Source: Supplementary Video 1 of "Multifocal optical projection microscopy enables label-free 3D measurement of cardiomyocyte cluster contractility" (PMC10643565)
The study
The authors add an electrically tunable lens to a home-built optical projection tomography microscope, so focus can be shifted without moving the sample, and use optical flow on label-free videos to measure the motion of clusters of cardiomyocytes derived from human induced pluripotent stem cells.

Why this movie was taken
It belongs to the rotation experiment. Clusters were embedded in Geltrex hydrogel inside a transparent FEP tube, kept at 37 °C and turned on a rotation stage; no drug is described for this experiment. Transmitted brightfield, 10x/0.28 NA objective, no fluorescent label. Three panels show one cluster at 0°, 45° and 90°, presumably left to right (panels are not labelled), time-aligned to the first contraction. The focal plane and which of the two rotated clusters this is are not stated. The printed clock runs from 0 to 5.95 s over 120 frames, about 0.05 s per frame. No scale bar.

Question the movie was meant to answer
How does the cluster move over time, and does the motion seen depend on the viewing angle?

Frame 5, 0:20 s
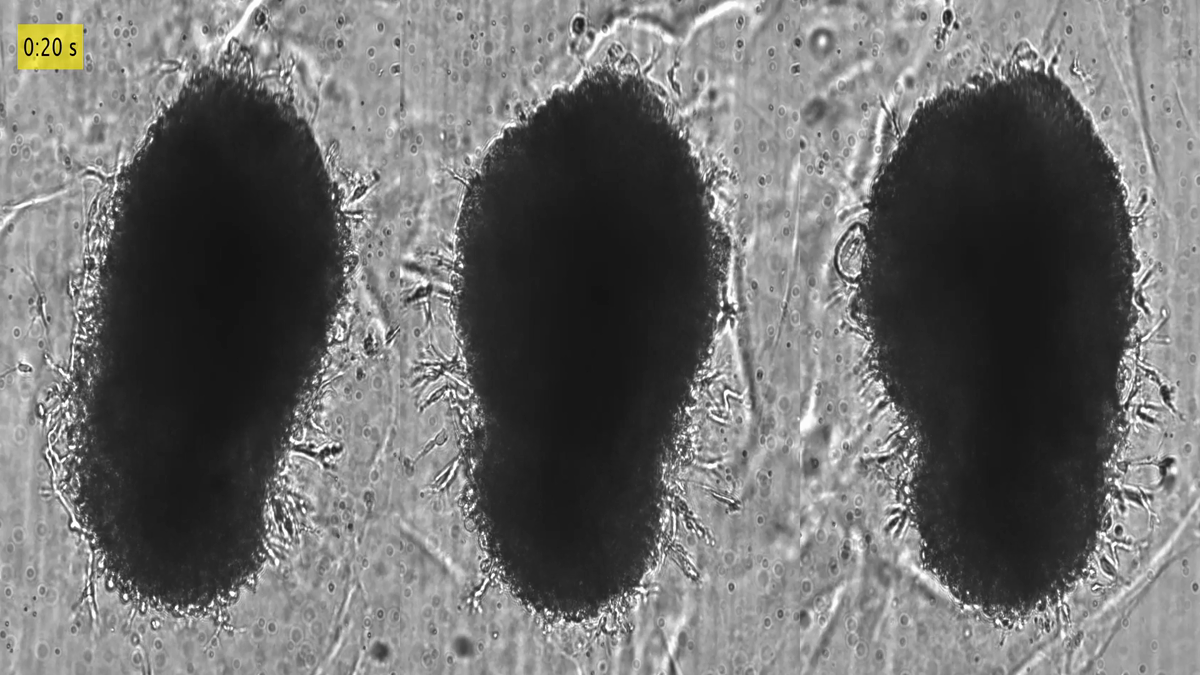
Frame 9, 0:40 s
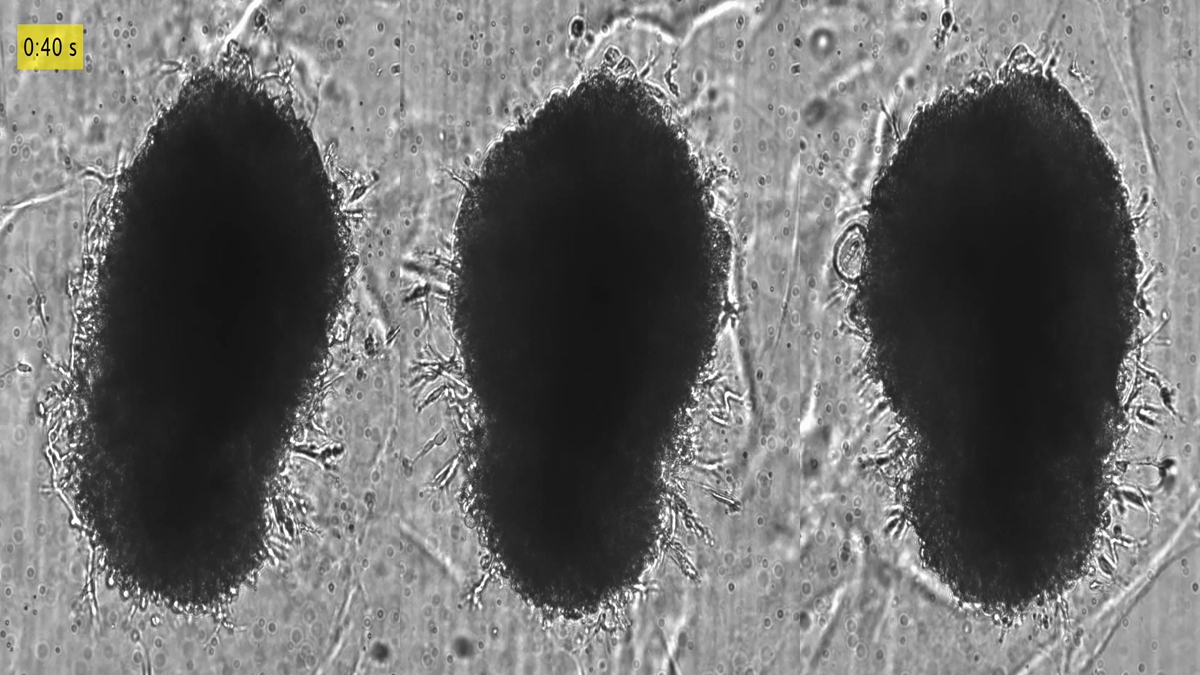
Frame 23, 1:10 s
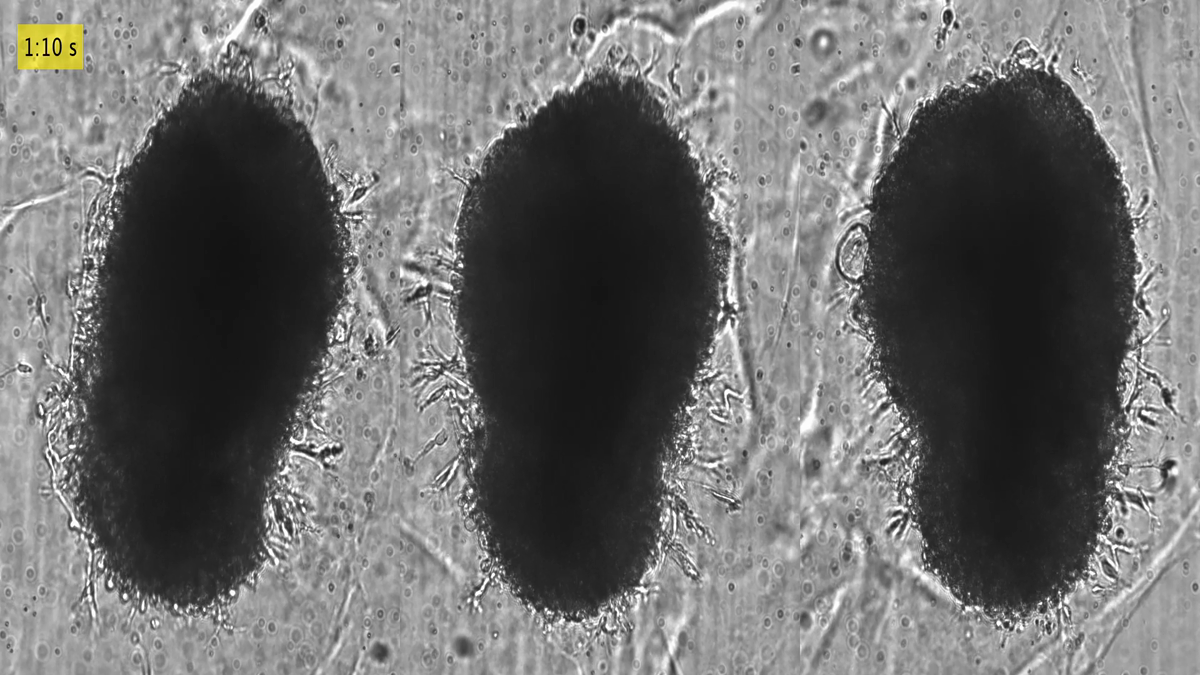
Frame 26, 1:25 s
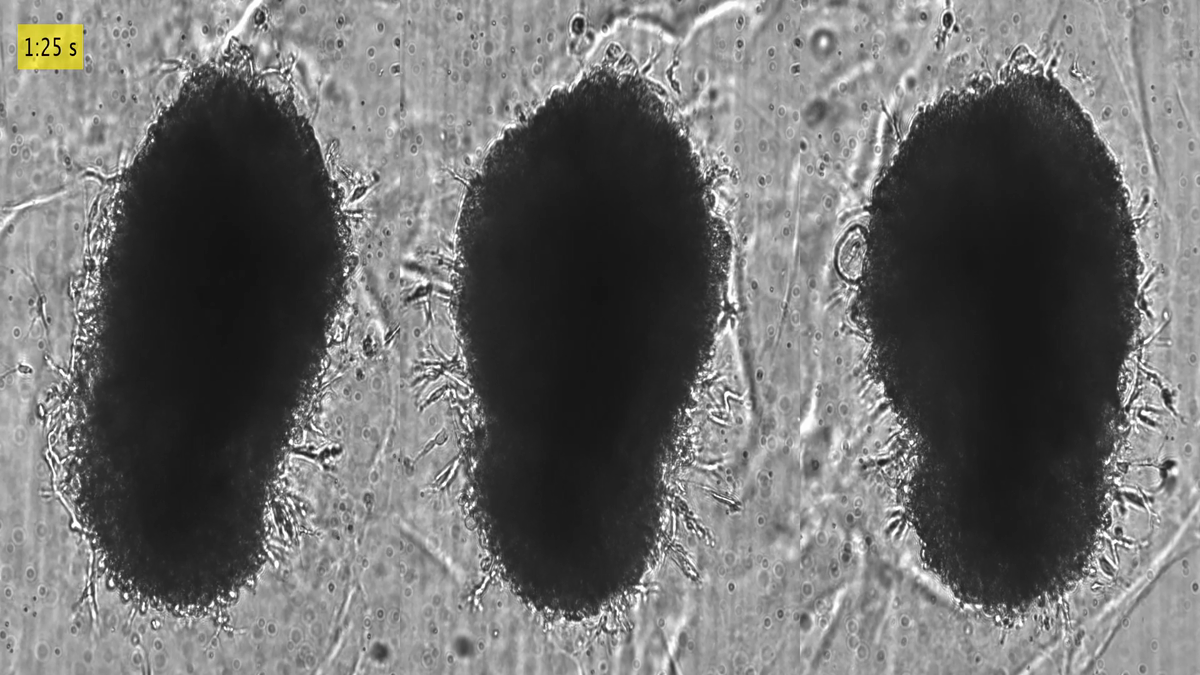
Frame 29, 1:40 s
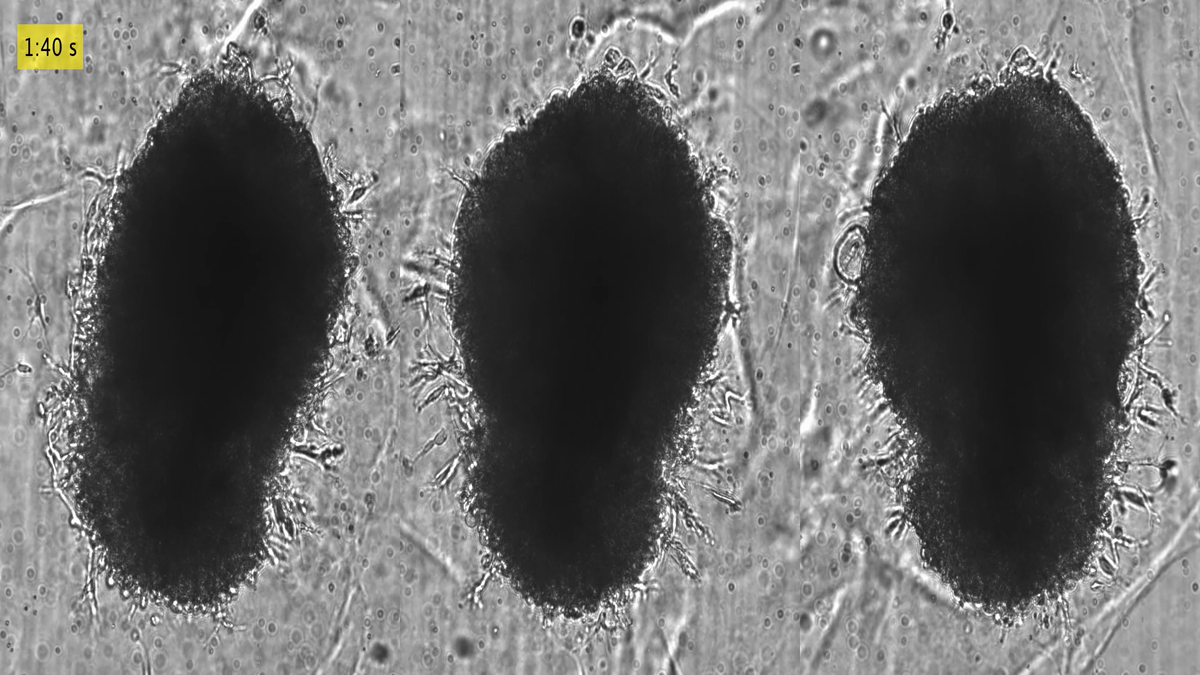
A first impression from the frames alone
The heart-muscle cluster gets longer and thinner at each beat instead of contracting toward its centre. Seen: in every beat the poles move outward while the broad lobe's flanks move inward, then everything returns within about 0.3 s. Notes measured about 2.5–3% lengthening and 2–3% broad-lobe narrowing. Because the same stroke appears at 0°, 45° and 90°, it is not an illusion of one projection. Established: muscle keeps nearly constant volume on this time scale. Inference: active shortening is probably mostly circumferential or transverse in the broad lobe, as in a hoop of muscle squeezing a core. Alternatives are a stiff sideways gel bond that sets the rest shape, or reversed labels, with the wide form being contraction. The brief excursion and long pause argue against reversal but do not exclude it.

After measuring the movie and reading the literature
Heart-cell cluster lengthens, not rounds up, each beat
In all 20 beats measured, this pear-shaped clump of human heart-muscle cells grew about 3% longer and 1.5–2% thinner at nearly constant volume, so its shadow got bigger rather than smaller.

What is untested comes first: there is no calcium, voltage, fibre map, gel stiffness or myosin inhibitor, so the cause of the motion is inferred. The motion itself is firm.

A ball of heart-muscle cells is usually imagined to pull in towards its middle. This pear-shaped cluster does not. In 20 of 20 beats over three views, its ends move out while the sides of the broad lobe move in; it is longer, narrower and larger in silhouette each time. The long axis grows 3.1–3.5%, the short axis shrinks 1.5–2.2%, and the silhouette grows 1–2%, against resting noise below 0.1%. Outlines from 0° and 90° together give a volume change of −0.25%, although single views scatter from −1.0 to +0.7%.

Artefacts fail. Zoom would change both axes alike. The axis turns by less than half a degree. Views spread over 90° agree, and two further focal planes in Video 2 add 12 of 12 beats; its middle panel is the same recording as the 0° panel and does not count.

The brief state is very probably contraction: reached in 0.1 s, left in 0.17 s, lasting 0.35–0.37 s of each 0.86–0.98 s cycle, matching the paper's times for cluster 2.

Muscle volume is constant on this time scale (established knowledge). Direction-free tension round the outside would push an elongated body towards a sphere; here it becomes less spherical. The simplest inference is net shortening across the broad lobe. In other cardiac spheroids outer cells follow the curvature, which permits a hoop but does not prove it. Muscle confined to an equatorial zone, or uneven gel attachment, would also serve; the nearby gel does move. One measurement is awkward: optical flow shows little lengthwise stretch inside the belt itself, though that core is black and textureless.

Generality is barely tested. The rounder cluster of Video 4 has the same sign in 22 of 22 beats, but about four times smaller, in one view, with mixed edge movements.

The source paper, read in full with Figs 1–4 and the supplement, reports displacement magnitude and timing by angle and depth, never the direction of shape change. The nearest opened paper describes cell alignment but not this shape change. Another uses fractional area change as contraction amplitude; in this cluster that signal would be reversed. What remains new is the measured direction of the beat in one cluster; the hoop is a reasonable, unproven reading.

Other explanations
1. Uneven surroundings or rest shape (gel bonds, cells spreading into gel at the flanks, 1.5 mm tube) with near-isotropic tension: about 20%. Gel near the cluster moves 3.0–3.7 px, far gel 0.7–0.8 px, so coupling is real. Not tested further.
2. Muscle concentrated in an equatorial zone with passive poles and no alignment: about 15%. Flow strain concentrated above and below the belt would fit, if it is real.
3. Reversed labels: about 4%. Needs contraction to fill about 60% of the cycle and relaxation faster than contraction.
4. Tilt, zoom, focus or threshold artefact: about 1%. Axes change in opposite sense; all three angles narrow; three focal planes and three thresholds agree; background steady (150.5–151.8).

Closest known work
Nearest: PMC7033479 (opened). Same: hiPSC-cardiac spheroids, outer cells aligned along curvature, core random, beating recorded by video. Differs: whole-image motion amplitude; no shape change per axis in passages read. Left as new: direction and size of the shape change, and the rise in projected area.
PMC6622471 (opened): organoid contraction measured as fractional area change; axes not separated.
PMC5929561 (opened): fused elongated cardiac microtissues; conduction and fusion, says such tissues lack anisotropic structure; no beat shape in passages read.
PMC9054831 (opened): heart organoids; nothing matching in passages read.
Abstract only: PMC6004416, contraction angle on fibrin threads; PMC6023278, narrowing, shortening and lengthening of the intact heart, a fibre-banded wall.

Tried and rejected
Threshold, in-plane rocking, zoom and focus artefacts: rejected. Video 2 middle panel as a repeat: rejected, it is the same recording. Video 4 as a full replication: rejected, one view and about four times smaller, so out-of-plane shape change is unknown. Local strain in the dark core: unreliable; it did not support uniform stretch. Ten searches cover titles and abstracts only, so absence in print is weak evidence.

